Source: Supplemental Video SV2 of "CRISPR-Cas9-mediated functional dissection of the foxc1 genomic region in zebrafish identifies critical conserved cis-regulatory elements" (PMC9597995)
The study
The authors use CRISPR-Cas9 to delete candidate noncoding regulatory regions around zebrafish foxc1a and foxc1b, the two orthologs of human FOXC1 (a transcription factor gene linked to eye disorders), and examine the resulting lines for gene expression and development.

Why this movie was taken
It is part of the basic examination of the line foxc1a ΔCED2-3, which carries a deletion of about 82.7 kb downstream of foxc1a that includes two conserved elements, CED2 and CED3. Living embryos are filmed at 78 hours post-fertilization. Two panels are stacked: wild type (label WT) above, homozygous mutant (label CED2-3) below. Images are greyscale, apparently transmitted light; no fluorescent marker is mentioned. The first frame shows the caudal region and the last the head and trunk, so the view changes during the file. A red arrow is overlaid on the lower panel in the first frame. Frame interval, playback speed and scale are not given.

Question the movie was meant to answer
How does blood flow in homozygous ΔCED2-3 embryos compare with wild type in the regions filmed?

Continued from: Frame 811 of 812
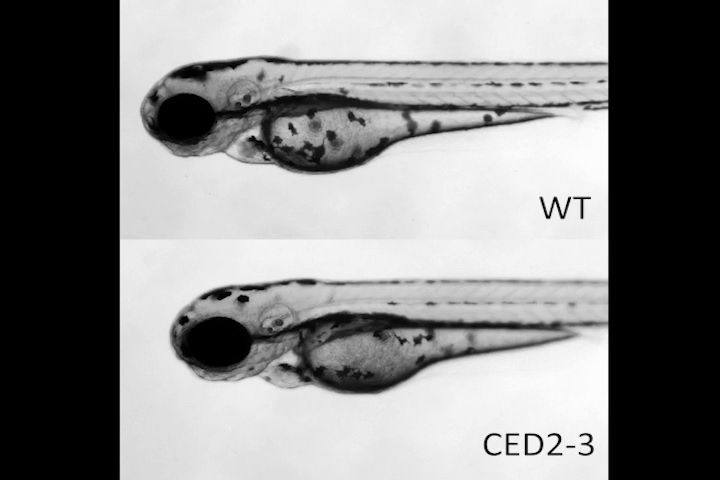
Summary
In a 78 hpf zebrafish, the heart drives erythrocytes through the arch arteries and dorsal aorta into the caudal artery, and the caudal and cardinal veins return them. Times are frame numbers because the interval is unknown.

In frames 1-399 both tails stay relaxed, with straight notochords and regular somites, and blood circulates in both. Erythrocytes run tailward in the artery, headward in the vein and through the intersegmental vessels. The mutant's venous blood advances less than half as far per frame as the wild type's, steadily throughout. Around frames 401-535 the bodies are carried rigidly through the view, which brings both hearts and yolks into sight. The mutant's pericardium is small and clear, arguing against severe, long-standing pump failure.

Both hearts are beating by frames 455-485. With the bodies at rest (frames 541-811), the wild-type cycle lasts about 11.5 frames and the mutant's about 13.6, so the mutant heart is about 15% slower. Erythrocytes also run along the dorsal aorta and cardinal vein of both trunks (wild type from frame 485, mutant from frame 561), and the mutant's venous flow is again the slower.

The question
Blood flow in this mutant is complete in its route but slower than in wild type. No vessel is blocked: blood passes the arrowed site, reaches about as close to the tail tip as in wild type and returns to a beating heart. The mutant's pattern advances about 40-45% as far per frame as the wild type's in the caudal vein and about 40% as far in the cardinal vein (frames 1-383), with a similar gap in the trunk (frames 561-621 and 723-811). Arterial flow also seems slower, but the cells move too fast between frames for a firm figure.

Because tail and trunk are both slow, a local tail defect or shunt is less likely than a body-wide fall in flow, probably through lower cardiac output. Stroke volume and vessel depth were not measured. The comparison assumes both clips share one recording rate and magnification, and it covers one embryo of each genotype. In the companion movie of the larger CED1-3 deletion, venous blood is slower still and spreads through a broader tail plexus, so the two deletions may form a graded series.

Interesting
1. The mutant's venous blood is more than twofold slower although its heart rate is only about 15% lower (frames 1-383 and 541-811). Smaller stroke volume or a larger total venous cross-section could fill the gap; anesthetic depth and temperature are rivals. Confidence is fairly high for this pair and low for cause. Test with high-speed imaging of ventricular volume and gata1-labelled erythrocytes in kdrl-reporter siblings.

2. The mutant's eye outline is about 10% longer along the body axis but no deeper (frames 601 and 811). This could mean altered eye growth or fluid drainage, but body tilt would lengthen the outline by offsetting the far eye and is perhaps likelier. Confidence is low. Measure eye diameter and anterior chamber depth in strictly oriented, blinded larvae.

3. The mutant's yolk is darker between its melanophores, which leave much of the side of the yolk bare, whereas the wild type's are scattered across it (frames 485 and 811). Yolk lipid handling and neural crest migration might each be altered; variation between individuals is a strong alternative. I am fairly sure of the difference in this pair, but not that the deletion causes it. Compare many siblings using Oil Red O staining and crest reporters such as sox10 or mitfa.

